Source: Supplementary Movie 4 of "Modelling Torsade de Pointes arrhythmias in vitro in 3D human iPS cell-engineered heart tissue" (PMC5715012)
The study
The authors build multi-layered cardiac tissue sheets from human iPS cell-derived cardiomyocytes mixed with non-myocytes (mesenchymal cells), place them on a multi-electrode array, and test how their beating and electrical activity respond to drugs that block the IKr potassium channel.

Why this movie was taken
It shows a sheet treated with the IKr blocker E-4031 at 1 µM (label in frame); a separate movie shows beating before the drug. Top: grey image of the sheet with a colour overlay from Motion Vector Prediction, which maps the amplitude of cell motion (contraction and relaxation) at each point; no colour scale is printed. The black dots are the 8 × 8 electrodes, 150 µm apart. The small white box is not explained. Bottom: extracellular field potential (green), with a printed axis from 0 to 8 s; the electrode used is not stated. The frame interval is not stated. Scale bar 1 mm.

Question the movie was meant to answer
With the drug present, how does contractile motion spread across the sheet over time, and what does the field potential look like?

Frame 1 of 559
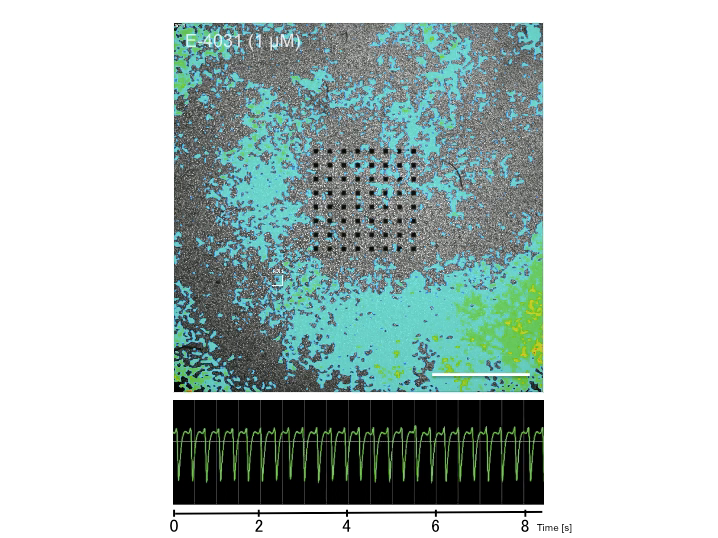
This engineered human heart sheet couples iPS cell-derived cardiomyocytes with mesenchymal non-myocytes in several layers. In such tissue, an action potential normally passes from cell to cell through gap junctions, and calcium entry and release make each myocyte shorten just behind the electrical front. The hERG channel current, IKr, then helps repolarize the membrane. E-4031 blocks that current, so it should lengthen the action potential. Uneven lengthening, or early afterdepolarizations, can favour triggered beats and re-entry. The experiment asks whether contraction still crosses the sheet in an orderly way.

Here the sheet is not moving as one: the tissue on the scale-bar side of the electrode array moves over a broad area, most strongly toward one corner, while a weaker, patchy band moves along a neighbouring flank and much of the array region is nearly still. These regions are probably at different phases of the beat, but motion amplitude alone cannot separate contraction from relaxation, or show direction from one frame.

The field potential, whose preceding 8 s are plotted, shows sharp deflections about every 0.32 s, roughly 190 per minute and nearly regular. In the pre-drug movie of what looks like the same field, the sheet fired only about every 2 s. IKr block usually slows beating, although E-4031 can depolarize some iPS cell-derived clusters and speed them up (PMC3396384). A sixfold rise more probably means a tachyarrhythmia driven by re-entry or a rapid focus; the path of motion should help distinguish them.

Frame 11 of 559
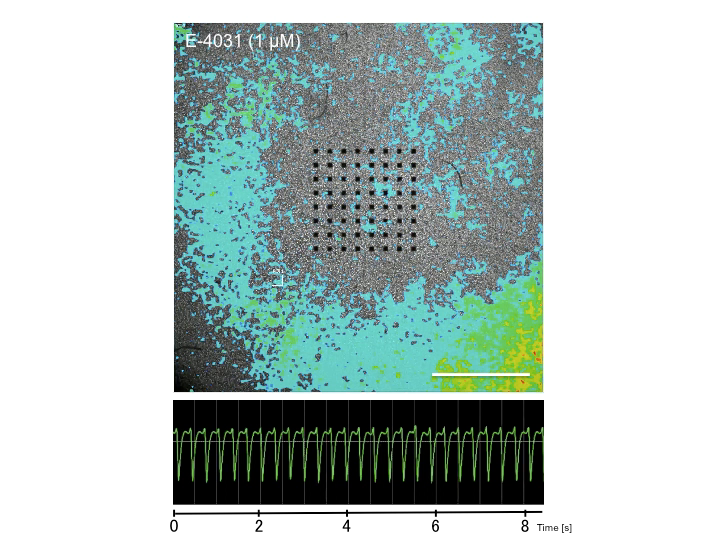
Mechanical activity is travelling through the sheet rather than flickering in place. On the flank beside the electrode array, the moving band has shifted outward by roughly 0.3-0.4 mm and become more continuous. Tissue it occupied next to the array has gone quiet, while myocytes farther out have begun to move. This is what a contraction or relaxation front passing through coupled myocytes would produce.

The band now joins the broad moving area on the scale-bar side, which has spread toward the neighbouring corner and strengthened at its far corner. Motion at the outermost edge of the neighbouring corner has meanwhile died away, perhaps the tail of an earlier wave leaving as the next approaches.

The array region remains mostly still. The curved active zone around it would fit an arm of a re-entrant wave, but a focus spreading outward could look similar. The map has effectively advanced only one step, so neither rotation nor conduction speed can be established yet.

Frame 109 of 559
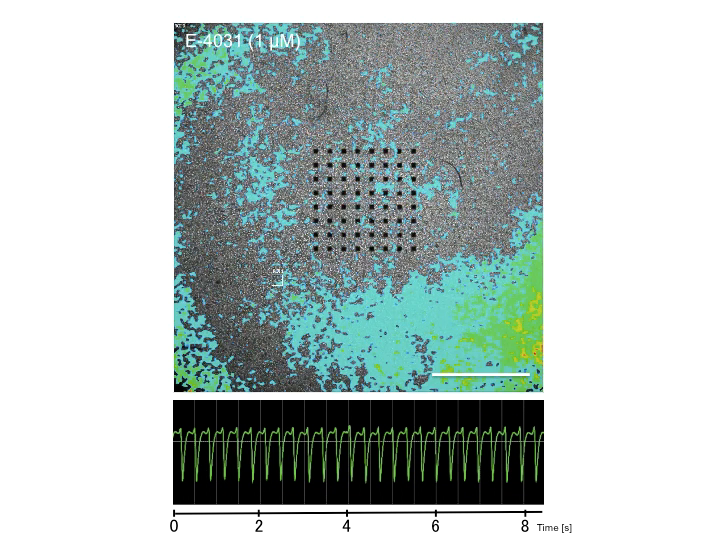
The sheet is driving itself with a sustained rotating wave, and the path of motion now favours re-entry over a focus. Around the electrode array, the moving arm goes clockwise, from the flank opposite the scale bar, along the side, to the scale-bar side. On the other flank, a band moves outward, and as it reaches the sheet's margin a new one forms beside the array. Over several beats, the timing of motion advances by one full cycle on a circuit around a point just beyond the array's edge, on the flank opposite the scale bar. A single focus would instead push rings outward in all directions. The array tissue, which moves weakly and intermittently, therefore lies close to the pivot.

Two bands coexist, most likely because contraction and relaxation both register as motion: before the drug, each slow beat of this sheet produced two successive sweeps of motion.

The field potential, which advances in half-second steps, remains fast, uniform and close to 190 per minute, suggesting one stable circuit rather than chaotic, shifting waves. Uneven repolarization under E-4031 may have blocked conduction locally and allowed rotation to start, but its onset is not shown.

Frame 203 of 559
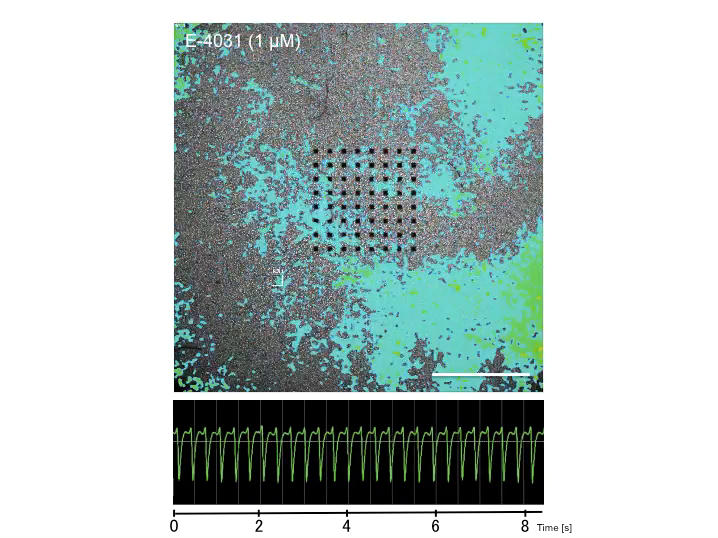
The sheet is still in the same sustained, fast rhythm. The field potential keeps its shape and roughly 0.32 s interval, with no dropped beat or pause, so the driver re-excites the tissue reliably each cycle.

The circuit continues to turn clockwise. The inner end of an active band lies beside the array on the flank opposite the scale bar, passes along the side nearest the strongest-moving corner, and reaches the scale-bar side. Motion then appears on the remaining flank and travels to the margin as the array falls quiet. New motion starts near the array while the margin is still moving. Coupled myocytes are thus held at different phases, so the sheet cannot contract as a unit.

Much of this motion is also directed outward, as expected when a spiral's arms expand. Outward travel alone could come from a rapid focus, but a focus would not carry the timing of motion through a full cycle around the array, as happens here. The point about which it turns stays within roughly half a millimetre of the same array edge over these beats, so the circuit is close to anchored. With IKr blocked, slowly recovering tissue could probably help hold it there.

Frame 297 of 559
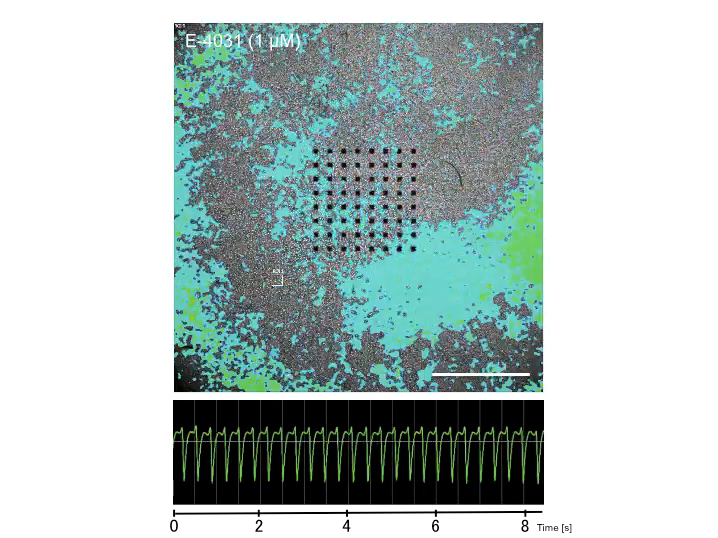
The rotating driver persists with its path little changed. An active band first lies on the flank of the array opposite the scale bar, then its inner end moves clockwise along the side to the scale-bar side, where it is now broad. Ahead of it, an older arc has swept outward to the far margin, leaving quiet tissue between them. A focus would send out rings, but would not readily carry the inner end of a band around the array. The two bands are most likely the shortening and relaxation phases of one wave, with some passive pulling by neighbours.

The field potential keeps its shape and roughly 0.32 s interval. The tissue at the electrode must therefore recover excitability within that time despite IKr block. Such rates are within reach of these cells: re-entrant waves in rings of human iPS cell-derived heart tissue, without the drug, run at about 2-4 Hz (PMC7070090). Rapid activation probably shortens the action potential, with other potassium currents such as IKs helping repolarization, so the circuit can keep finding excitable tissue ahead of it.

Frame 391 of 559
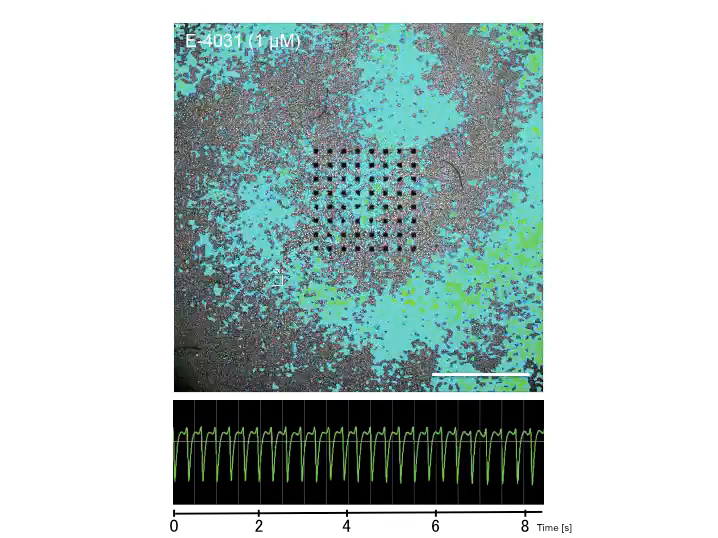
The sheet is still running a fast clockwise circuit, but its pivot has begun to wander. Earlier beats turned about a point just outside the array, on the flank opposite the scale bar. In this stretch the centre of rotation passes into the array and on toward its edge away from the strongest-moving corner, a displacement of just under a millimetre. The motion pattern becomes less like the earlier one.

One beat can be followed almost all the way around. Motion passes clockwise from the scale-bar side to the flank away from the strongest-moving corner. It fades as it reaches that margin, while patchier motion appears opposite the scale bar, then a broad zone on the remaining side, and finally an arc back on the scale-bar side. This return supports re-entry. Tissue on opposite sides of the array moves together, which fits shortening and relaxation bands of one wave.

The field potential stays rapid, but its latest few deflections have a blunter positive peak before each downstroke, and their intervals have lengthened to about 0.34-0.35 s. The wavefront is probably reaching the electrode by an altered path as the re-entrant core shifts; a local change in repolarization is also possible. Neither the rhythm nor the sheet's asynchrony shows signs of ending.

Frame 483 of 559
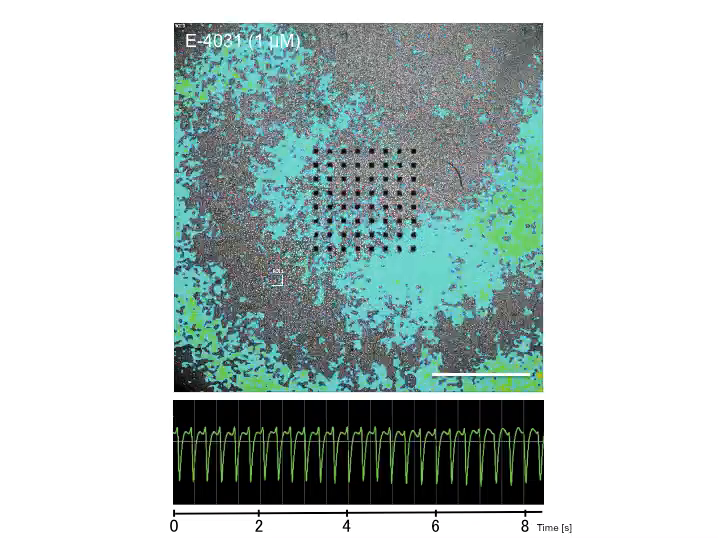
The pivot of the circuit wanders farther and then returns. It moves out toward the flank away from the strongest-moving corner, about a millimetre from its original place, then swings back to just beyond the array's edge opposite the scale bar. The rotating wave survives this excursion, which resembles the meander of a core that is only loosely held. By the newest beats, motion again follows the earlier clockwise spiral: its inner band passes from the flank opposite the scale bar, across the array's border, to the scale-bar side, while an older arc moves out to the margin.

The change in the field potential has meanwhile persisted and grown. In the newest beats, the sharp positive peak before the downstroke has merged into a rounded dome, and intervals average about 0.34 s rather than 0.32 s. A sharp positive deflection generally marks a wavefront approaching an electrode, so its loss suggests that activation starts closer to the recording site or arrives from another direction. The wandering core could have begun this change, but its return without recovery of the waveform points also to altered repolarization or slower conduction. The electrode is unidentified. Opposite regions remain out of phase, and rotation shows no sign of stopping.

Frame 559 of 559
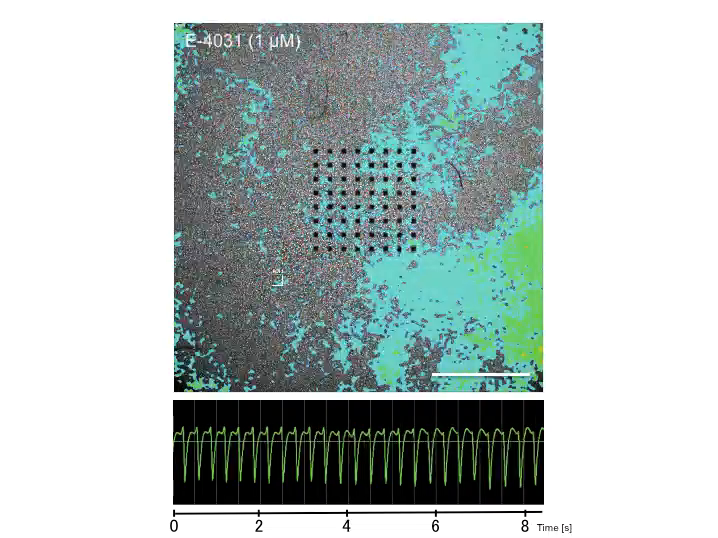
The circuit keeps running to the end of the movie, and its path has settled: several beats later, the sheet returns to nearly the same motion pattern as at the previous note. In the last beat, bands beside the array and on its scale-bar side move outward and merge into one broad arc. As that arc reaches the margin, tissue near the array falls quiet. New motion then starts on the opposite flank, spreads clockwise to the scale-bar side and recruits the array. The timing of motion still advances through one full cycle around a point about 0.3-0.4 mm beyond the array's edge opposite the scale bar. This identifies a rotating wave rather than a simple focus, although it does not show whether structure or slow recovery holds the pivot.

The field potential keeps its rounded peaks and roughly 0.34 s interval, with some deeper troughs. The core is back where it turned in the early beats, yet the waveform is not, so a displaced core alone does not explain the lasting change. Altered repolarization, slower conduction, or a small change of path near the electrode is more likely. With IKr blocked, the sheet remains electrically regular but mechanically asynchronous, as in re-entrant tachycardia. This movie shows neither how the rhythm began nor what would stop it.

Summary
Gap-junction-coupled human iPS cell-derived cardiomyocytes relay excitation through the sheet, and each contracts after its action potential. Before the drug, what appears to be the same sheet fired about every 2 s, with motion crossing it in one direction and quiet tissue between beats. Under E-4031 it sustains a rapid, nearly regular rhythm and never moves as a unit. The frame interval is unstated; the trace advances 0.5 s about every 30 frames, which suggests roughly 17 ms per frame, or about 9 s in all, although many frames repeat. Intervals are about 0.32 s (190 per minute) until near frame 300, then average about 0.34 s to the end, as sharp positive peaks become rounded domes.

Motion bands form near the array, move clockwise around it and sweep out to the margin. Motion recurs roughly every 10 frames, about twice per electrical cycle on this timing. This fits separate contraction and relaxation bands, since each pre-drug beat also gave two sweeps. The timing of motion advances one full cycle around a pivot usually 0.1-0.6 mm beyond the array's edge opposite the scale bar, so re-entry is strongly supported. The pivot wandered about a millimetre and returned (roughly frames 300-440). IKr block probably favours re-entry through uneven recovery, but neither onset nor termination appears.

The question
Largely answered. Contractile motion crosses the sheet asynchronously, as outward-moving bands whose inner ends turn clockwise around a pivot beside the array. Frame 297 shows an inner band and an older margin arc with quiet tissue between; the sequences to frames 109, 203, 297 and 559 show rotation. The pre-drug beats, which sweep across from one side, show no such rotation. The kymograph confirms repeated activity but samples only one margin, so it cannot show rotation. Amplitude maps do not separate contraction from relaxation in a single frame, neighbours may pull tissue passively, and the mechanical pivot may not lie exactly at the electrical core.

The field potential is answered clearly for one unidentified electrode: fast, repetitive deflections without pauses, with a late change in shape and interval (compare frames 1 and 559).

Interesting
1. The pivot makes a looping excursion of about a millimetre, and the field potential changes shape and slows by about 6% at about the same time. The pivot then returns, but the waveform does not (frames 297-559). The core's movement may have started the change, but lasting alteration of repolarization or conduction is needed to explain its persistence, unless the path changed too close to the electrode to see. The changes are clear; their cause and exact timing relative to each other are uncertain. Activation maps from all 64 electrodes, with optical voltage mapping, would distinguish these.

2. Tissue keeps following a cycle near 0.32 s despite IKr block. Re-entrant waves in rings of human iPS cell-derived heart tissue without the drug reach about 2-4 Hz (PMC7070090), so the rate itself is plausible. Rapid activation may shorten the action potentials, with IKs or other currents supporting repolarization. The rate is well supported; the mechanism is a guess. Voltage imaging during paced rates, with an IKs blocker added, would test it.

3. The array tissue moves weakly, whereas one far corner often moves most strongly (frames 1, 109, 559). The pre-drug movie shows the same contrast during slow, unidirectional beats, so the pivot is not needed to explain it. Attachment to the electrodes, tissue thickness, myocyte density or the mechanics of the sheet's centre could do so. The pattern is secure; the cause is open. Staining for myocytes, non-myocytes and connexin 43, with thickness measured across the sheet, would test the structural explanations and whether weakly moving tissue helps hold the pivot.

